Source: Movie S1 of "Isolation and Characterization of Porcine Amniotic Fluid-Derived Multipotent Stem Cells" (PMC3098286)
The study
The authors isolate fibroblast-like cells from the amniotic fluid of pig fetuses at day 35 of gestation (pAF-MSCs), characterise their markers, and test which cell types they can form in culture under different induction media.

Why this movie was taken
It belongs to the cardiac differentiation tests. In the described protocol, cells are grown in suspension for 5 days to form embryoid bodies, kept 2 days in medium with vitamin C and/or 5-aza (control: basic medium), then attached to a 48-well plate in fresh basic medium for 10 days. Which medium this mass received, and its exact age, are not stated. The movie shows one cell mass in a single panel, in transmitted light; no fluorescent marker is described. No clock or scale bar is visible in the first and last frames, and frame interval, playback speed and magnification are not given. About half of the 909 frames are duplicates. Brightness and surrounding debris differ between the first and last frames.

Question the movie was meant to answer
Does the cell mass show any movement of its own, and if so, where and with what timing?

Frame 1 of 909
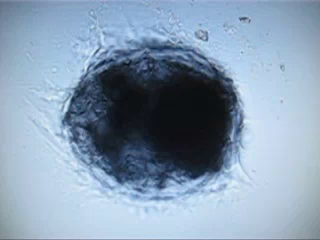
This is an embryoid body, a ball of pig amniotic-fluid mesenchymal cells that was grown in suspension and then allowed to settle on plastic. It appears attached, because thin, spindle-shaped cells or processes fan out from its margin onto the dish, most clearly on one flank. Around the edge, elongated cells lie in layers parallel to the surface, like a capsule, and looser, textured tissue lies just inside it. The core blocks nearly all the transmitted light, so it is thick and tightly packed. It may also hold dying cells, since oxygen diffuses poorly into large aggregates, but the frame cannot show that.

The cardiac protocol uses 5-aza, which inhibits DNA methylation and can release silenced genes, and vitamin C, which supports collagen production and promotes cardiac differentiation in other stem cells. Whether this mass received either is unknown. In established cardiomyocytes, spontaneous depolarisation lets in calcium, more calcium is released from internal stores, sarcomeres shorten, and gap junctions spread the beat to neighbours.

The movie asks whether any part of this mass does something similar. A beat should recur as a quick local pull and recoil, whereas fibroblast traction would be slow and drift would carry everything together. One frame shows structure only, so contractility and cardiac identity remain open.

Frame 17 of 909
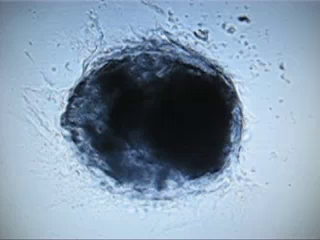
The embryoid body shows no contraction that can be separated from a change in focus. The capsule layers, the looser tissue beneath them and the particles lying free on the dish all change appearance together, mostly early in the interval, and then nearly settle without recoiling. A contraction would pull neighbouring tissue toward one site and release it, and would not bring distant particles into view. The slight sharpening and apparent outward shift of the pointed flank is therefore probably a different depth of a rounded surface, not cells pushing outward.

The new focal plane, probably nearer the plastic, does add to the anatomy. Fine processes now show around more of the margin than the one flank noted earlier, which strengthens the case that the mass is anchored by migrating mesenchymal cells. The scattered particles may be shed or dead cells, but their identity is uncertain. The core stays opaque, so any movement inside it would be hidden.

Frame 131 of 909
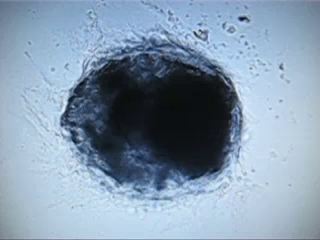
The embryoid body flickers through a run of quick, reversible changes, but none is a pull confined to its own tissue. About six times between frames 31 and 77, the capsule strands and inner tissue sharpen and soften again, at uneven spacings of roughly 6 to 12 frames. Recurring change is what beating would predict, yet particles lying far out on the dish turn crisp or pale and then dark in the same steps. Contracting cells could not do that to debris they do not touch, so vibration or refocusing of the whole view explains it better.

The mass then stays soft and calm from about frame 83 to 101. Near frames 103–107 the flank, capsule, processes and particles all slip sideways together, by less than 1% of the mass's width, and return. A contraction would pull opposite margins toward each other, so this is a jolt to the dish or camera.

The outline stays steady relative to the particles, as expected of an anchored mass in which adhesion and cohesion balance the slow actomyosin tension that mesenchymal cells usually generate. That tension is an inference. A small twitch during the flicker, or beating inside the opaque core, is not excluded.

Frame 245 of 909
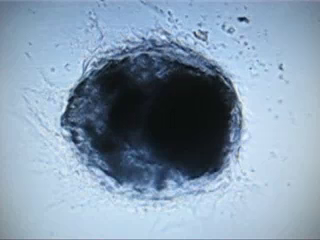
The embryoid body goes through its fastest flicker so far, then falls quiet. Between about frames 139 and 191 the capsule strands and flank tissue sharpen and blur repeatedly, often only 4 to 10 frames apart, with the flank pointed in some views and blunt in others. This is the most beat-like sequence yet. However, the free particles pass between dark, crisp and pale-centred in the same steps, which means that the whole field crosses focus. Shortening cells would move nearby tissue and spare distant debris. The spacing is also uneven, whereas a single pacemaker site would more likely impose a steady interval.

From about frame 195 to 243 the view is much steadier, and the rim, inner tissue and processes hold their places with only mild changes in sharpness. That calm makes a large, sustained contraction of the visible rim unlikely here.

The long process at the upper shoulder is clear again by the end, which supports the view that it had left the focal plane rather than retracted. Fine strands beyond the lower margin are probably mesenchymal cells or their processes on the plastic; their appearance is no evidence of fresh outgrowth. Movement inside the core, or a small twitch masked by the flicker, stays unresolved.

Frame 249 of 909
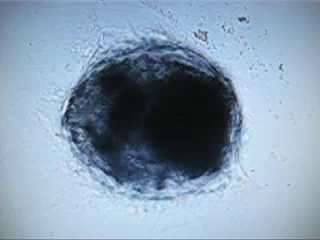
The embryoid body gives no sign of having contracted here, although its margin changes abruptly. It softens slightly at first, then within a single step the pointed flank looks smoother, the capsule over the top resolves into longer, parallel strands, and the fine processes beyond the flank fade. Particles lying well away on the dish become smaller and crisper in the same step. Cells shortening in the capsule could not do that to distant debris, so this is a change of focus, and the opaque core and overall outline stay put. The interval ends at that step, so it cannot show whether the change reverses.

The view strengthens the reading of the rim as layered, elongated cells wrapped around the mass, an arrangement that probably helps hold it together. The faded processes have probably not retracted, since thin, transparent cells can lose contrast near exact focus. That also makes my earlier guess that sharper processes meant a plane nearer the plastic less secure.  Beating remains undemonstrated.

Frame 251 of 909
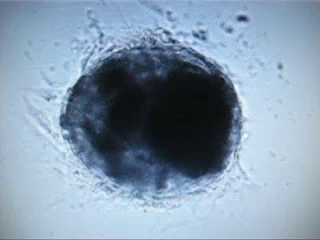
The embryoid body still shows no beat. The near-instant change at its margin is another refocus, because the free particles swell and blur far from the mass while the opaque core stays in place. The once-pointed flank now looks blunt and rounded, and the textured tissue inside it loses detail. Cells relaxing there could push out a flank, but they could not alter distant particles, so that point is probably a feature of depth in a rounded mass.

The fringe of cells is easier to see. Long, thin processes splay from the blunt flank, a strand rises from the upper shoulder, and a tapered extension leaves the lower corner opposite the flank. They are too long to have grown in so brief a step, so they were already there and have regained contrast, which supports the view that the earlier fading was not retraction. Spread around several sides, they probably anchor the mass through adhesions to the plastic.

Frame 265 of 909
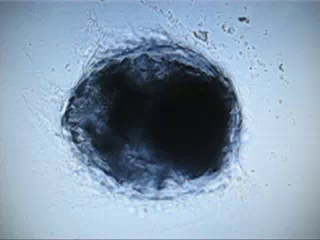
The embryoid body stays mechanically quiet, with no local pull and recoil. For most of the interval its outline and capsule barely change beyond slight sharpening and softening. Then the blunt flank becomes pointed again in one abrupt step, as distant particles turn small and crisp. Cells shortening at the flank could not sharpen debris they do not touch, so this is another refocus, and the flank's return to a point fits its shape varying with depth.

The sharper view shows that the looser tissue under the capsule is a network of wrinkled, crossing strands, probably elongated mesenchymal cells with the matrix they deposit. Nothing shows sarcomeres, and such a network could carry slow tension without beating. The processes beyond the flank become finer and fainter while the particles sharpen, which supports loss of contrast near focus rather than retraction. Small or brief twitches, or beating in the opaque core, remain possible.

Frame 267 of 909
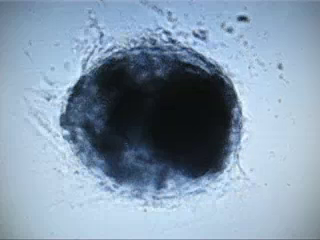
The embryoid body again shows no contraction of its own. Its pointed flank turns blunt within one short step and the wrinkled tissue beneath the capsule loses its strands, but distant particles on the dish swell and darken in place at the same moment. A beating patch would drag nearby cells and spare that debris, so this is a return to the other focal depth, much like the view at frame 251. The repeated switching between pointed and blunt could pass for a rhythm, but it belongs to the whole field rather than to the tissue.

This depth favours the outer fringe. Straight processes reappear beyond the flank, a forked extension leaves the lower corner opposite it, and a pebbly zone lies just outside the capsule over the top, perhaps rounded or loosely attached cells. Their quick return to familiar positions supports stable anchorage rather than new outgrowth. Weak or hidden beating remains untested.

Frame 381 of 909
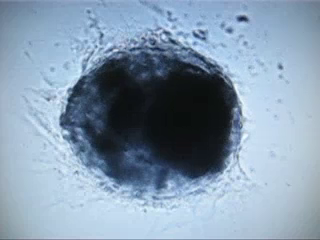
The embryoid body stays anchored while its appearance flickers in groups separated by calmer spells. The capsule and flank tissue sharpen briefly near frames 299, 305 and 311, soften, and then hold fairly still from about frame 337 to 363. They sharpen again at frames 377–379 and blur abruptly by frame 381. Free particles turn crisp and swell in every one of these steps, so the whole field is changing focus, probably through vibration or adjustment, and no rim site is seen pulling its neighbours.

The calm spell is a useful test, because a beat strong enough to shift the visible rim should stand out once focus is steady, and none does. One deep in the opaque core could still be missed.

The pebbly zone over the top now resolves into a low peak of angular and elongated cells heaped against the capsule, so my suggestion of rounded, loose cells looks less likely. The peak fades at the sharpest focus and returns in place, so it is not new growth. These are probably mesenchymal cells spreading from the mass onto the plastic, at a different depth from the capsule strands.

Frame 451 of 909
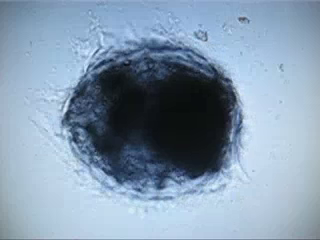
The embryoid body alternates between calm and flicker, and still shows no contraction of its own. The capsule strands and inner tissue sharpen near frames 389 and 397, stay soft and fairly still from about 401 to 423, then sharpen again near 425 and 433 and stay mostly sharp afterwards. Distant particles go through the same sequence, so the field as a whole is moving through focus. In the calm spell neither the pointed flank nor the crossing strands pull and recoil, which weakens the case for a large, sustained contraction of the rim.

By the end the capsule resolves into long, concentric strands and the tissue inside it turns finely wrinkled, while the particles have gone past their crispest point and look small and pale. This is a view like frame 1, and it again fits elongated cells wrapped around the mass.

The heaped peak nearly vanishes at this depth. Its cells may therefore sit above the plastic, or be thin cells losing contrast near focus, so my reading of them as spreading onto the dish is less secure.

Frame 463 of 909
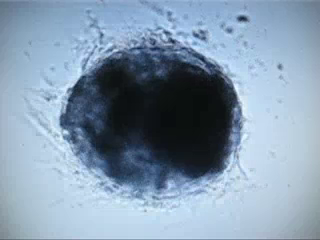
The embryoid body swings through its familiar appearances in quick succession, another beat-like sequence, yet nothing shows the tissue contracting. By frame 453 the flank blunts and the heaped cells over the top reappear, then the capsule strands and wrinkled inner tissue sharpen through frame 459 before everything softens again. Distant particles go from pale to dark, back through pale to crisp, and then swell again, in the same steps, while the core and opposite margin stay in place. A contracting mass could move distant debris only if a shared sheet of cells or matrix pulled it, and no pull toward the mass shows, so a change in focus remains the likelier cause.

The intermediate views suggest a graded passage through depths, so describing a switch between focal planes was too simple. The heaped cells and straight processes return where they were, which fits persistent, anchored mesenchymal cells. A small twitch would be especially hard to recognise during these changes.

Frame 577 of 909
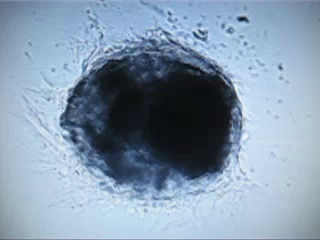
The embryoid body first flickers and then enters one of its steadiest stretches. Up to about frame 535 the capsule and crossing strands sharpen and soften several times, singly near frames 465 and 483 and in closer succession from 503, and distant particles change in step. These are passages of the whole field through focus rather than cells shortening. From frame 537 onward the rim, heaped cells and inner tissue hold nearly constant, with no local pull and recoil. That further weakens the case for sustained or large-amplitude contraction of the visible rim, although a very small twitch, or one in the core, could be missed.

The heaped cells and straight processes are clear at this softer depth, in their earlier places, as expected of mesenchymal cells that remain attached while any actomyosin tension stays balanced.

The core looks less uniform than I described: a faint paler band partly separates a large dense region from a smaller one toward the pointed flank. They could be two aggregates that fused in suspension, or simply uneven packing; movement within either would remain hidden.

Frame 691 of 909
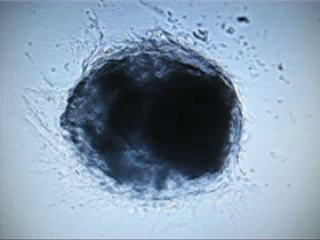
The embryoid body stays anchored while the whole view flickers again, this time through much of the interval. After a fairly calm start, the capsule resolves into concentric strands and softens about nine times between frames 605 and 681. The heaped cells over the top almost vanish at the sharpest depth, which lasts longest near frames 611–619, and return in place each time. Free particles change in the same steps, which cells contracting in the rim would not be expected to cause. The gaps are uneven, from about 4 to 16 frames, so there is no steady beat interval either. Vibration or refocusing fits better than a pacemaker.

Only the last few frames, from about 683, are nearly steady, and there the flank, heaped cells and processes hold position. This interval is therefore a weak test for small twitches.

The sharp views also show small, curled outlines in the flank tissue, probably folded cells and matrix; nothing in them identifies cardiomyocytes. The paler band still partly separates the two dense regions, which do not shift relative to each other. Two fused aggregates remain possible, but uneven thickness would explain the band as well.

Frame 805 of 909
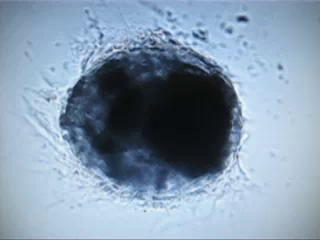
The embryoid body remains anchored through another dense burst of flicker, then becomes still, and shows no beat of its own. The capsule strands and curled tissue in the flank sharpen and blur about ten times between frames 699 and 787, mostly 4 to 14 frames apart. Contraction that lifted the tissue toward or away from the lens could produce that look, but it should leave the debris on the dish unchanged. Instead, near and distant particles turn crisp or pale and swell in step with the rim, while the outline and dense core hold position, so movement of the whole field through focus remains the better explanation.

From about frame 793 the view stays soft and steady, and no part of the visible rim pulls and recoils. This depth brings back the straight processes beyond the flank and the forked extension at the opposite lower corner, both where they were before. That persistence fits mesenchymal cells holding stable adhesions, and their straightness suggests they may be under steady actomyosin tension. Small twitches during the flicker, or beating inside the opaque core, could still be missed.

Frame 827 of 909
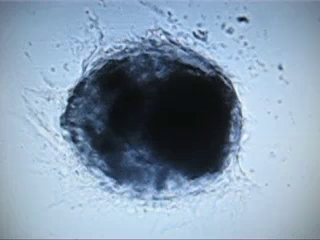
The embryoid body shows no beat here. The rim and inner tissue hold nearly still until about frame 816, then sharpen by frame 823 and soften again by frame 827. A twitch could also be this brief, but the free particles turn crisp and soften with the tissue, and the capsule, opposite margin and core are not pulled toward any site. One more refocus remains the better explanation.

At its sharpest, the view shows curled outlines both in the flank and beneath the capsule over the top, so the folded texture is not confined to the flank. These are probably elongated cells and matrix in a looser, more translucent layer around part of the dense core. The straight processes beyond the flank fade at that depth and return in place, as expected of cells that stay attached. Contraction inside the opaque core, or a small twitch masked by the focus change, remains possible.

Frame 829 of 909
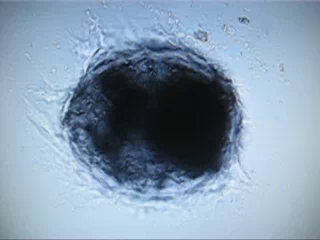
The embryoid body shows no beat, although its appearance changes more abruptly here than in most earlier steps. Within a single step the flank rounds off, the dense core's edge seems to draw in slightly on the opposite side, and the capsule sharpens into concentric strands. That could pass for a twitch, but free particles far from the mass turn from dark to pale-centred in the same step. Shortening cells could not do this, so focus has probably crossed to the other side of the particles. The interval is too short to show whether the change recoils.

The processes beyond the flank and the shoulder strand also turn brighter without moving, which supports loss of contrast near focus, not retraction, as the reason they faded before. Curled outlines now show below the core as well as in the flank and over the top, so the looser layer, probably mesenchymal cells and matrix, surrounds more of the core than I described. Movement within the core remains hidden.

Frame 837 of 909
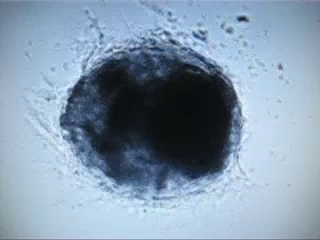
The embryoid body swings back, forward and back again without showing a contraction of its own. By frame 831 the capsule strands and curled outlines of frame 829 have blurred and the dense core's edge has moved back outward. At frames 833–835 the capsule sharpens once more, and by frame 837 it has softened and the heaped cells over the top stand out. Two quick cycles like this could pass for beats with recoil. However, distant particles go from pale to dark, turn crisp and darken again in place over the same steps, which makes passage of the whole field through focus the better explanation.

The processes beyond the flank almost disappear midway and then return along the same paths, as thin, transparent cells do when focus passes through them. This is the clearest support so far for attached cells losing contrast rather than retracting. The heaped cells also reappear in place, so they are probably a persistent part of the mesenchymal fringe. A small twitch, or movement inside the core, would still be masked.

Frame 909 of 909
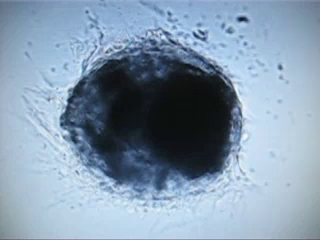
The embryoid body ends the movie attached and mechanically quiet. The rim and curled inner tissue sharpen mildly near frames 839 and 849, but the free particles sharpen too, so these are the last small focus changes. Otherwise the flank, capsule, heaped cells and core edge hold their places, with only slight flicker in sharpness and no pull and recoil. The heaped peak and the processes beyond the flank resolve where they were before, so the mesenchymal fringe probably keeps stable adhesions, with any actomyosin tension balanced.

Across the movie the mass flickers in repeated bursts, but the debris flickers with it, so I can identify no movement of the mass's own and no site or rhythm. When views at matching focus are compared, no rim region shifts consistently apart from the particles. A pull of about 0.3% of the mass's width across the flank should have stood out, so large contraction of the visible rim is unlikely. A smaller or very local twitch, or movement inside the opaque core, is not excluded. Even a beat-free mass could contain cardiac-like cells: in other work, amniotic-fluid stem cells made cardiac troponin T without contracting (PMC6349909). This unlabelled view cannot test that.

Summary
This embryoid body of pig amniotic-fluid mesenchymal cells behaves as a cohesive, anchored aggregate. A dense core sits partly within looser tissue, probably elongated cells and matrix, and capsule-like cell layers wrap around the outside. Straight processes probably fix the mass to the plastic, where adhesion and cell cohesion would balance slow actomyosin tension.

Only frame numbers are available, so real timing is unknown. The striking event is a rapid flicker: the capsule and flank sharpen and blur about fifty times, in bursts near frames 31–77, 139–191, 377–459, 503–535, 605–681, 699–787 and 821–839. Particles on the dish change in the same steps, so passage of the whole field through focus is the better explanation. Near frames 103–107 the mass and particles also slip sideways together by less than 1% of its width. Frames 195–243, 537–577, 793–819 and 841–909 are steadier and show no pull and recoil. Processes, heaped cells and dense core return to the same places whenever similar depths are compared, so net outgrowth or retraction is not evident.

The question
The movie shows abundant movement, but I could not separate any of it from movement of the whole view, and therefore found no beating site. Within bursts the changes most often recur about 6 frames apart, but gaps vary from 4 to over 10 frames and pauses last up to about 80, so there is no steady rhythm. The authors caption a companion movie as a slow beating cell mass, so they probably regard this one as beating too. Parts of both companion movies also show sharpening that includes surrounding debris or cells, so they are not clean examples for comparison.

Against a beat, near and distant particles change with the tissue. When views at matching focus are compared, no rim region shifts consistently apart from the particles; a pull of about 0.3% of the mass's width across the flank should have been detectable. This makes large contraction of the visible rim unlikely. A smaller or very local twitch, one masked during a burst, or movement inside the opaque core remains possible. Steady focus on a rigid stage, with a calcium indicator, would decide. The medium is unknown, so this says nothing about whether vitamin C or 5-aza worked.

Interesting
First, a faint paler band separates a large dense region from a smaller one (frames 1, 249, 805, 909). Two aggregates may have fused, or packing may be uneven. Confidence in the band is moderate, in fusion low. Mixing differently labelled aggregates would test fusion; sections with viability staining would show whether dead cells contribute.

Second, layered, elongated cells surround a looser, translucent zone (frames 1, 249). In spheroids of limbal mesenchymal cells, several layers of flattened cells likewise enclose an inner zone rich in matrix (PMC7387529). Surface tension may align the outer cells while matrix accumulates beneath. Confidence in the layering is fairly high, in the mechanism low. Actin and collagen staining, with and without myosin inhibition, would test it.

Third, the straight processes are most conspicuous beyond the pointed flank, with a forked extension at the opposite lower corner (frames 1, 805, 909). Anchorage may be uneven, and tension may shape the flank. Confidence in the asymmetry is moderate, since focus affects visibility, and in tension low. Focus stacks, adhesion staining and laser-cutting a process, watching for recoil, would test this.

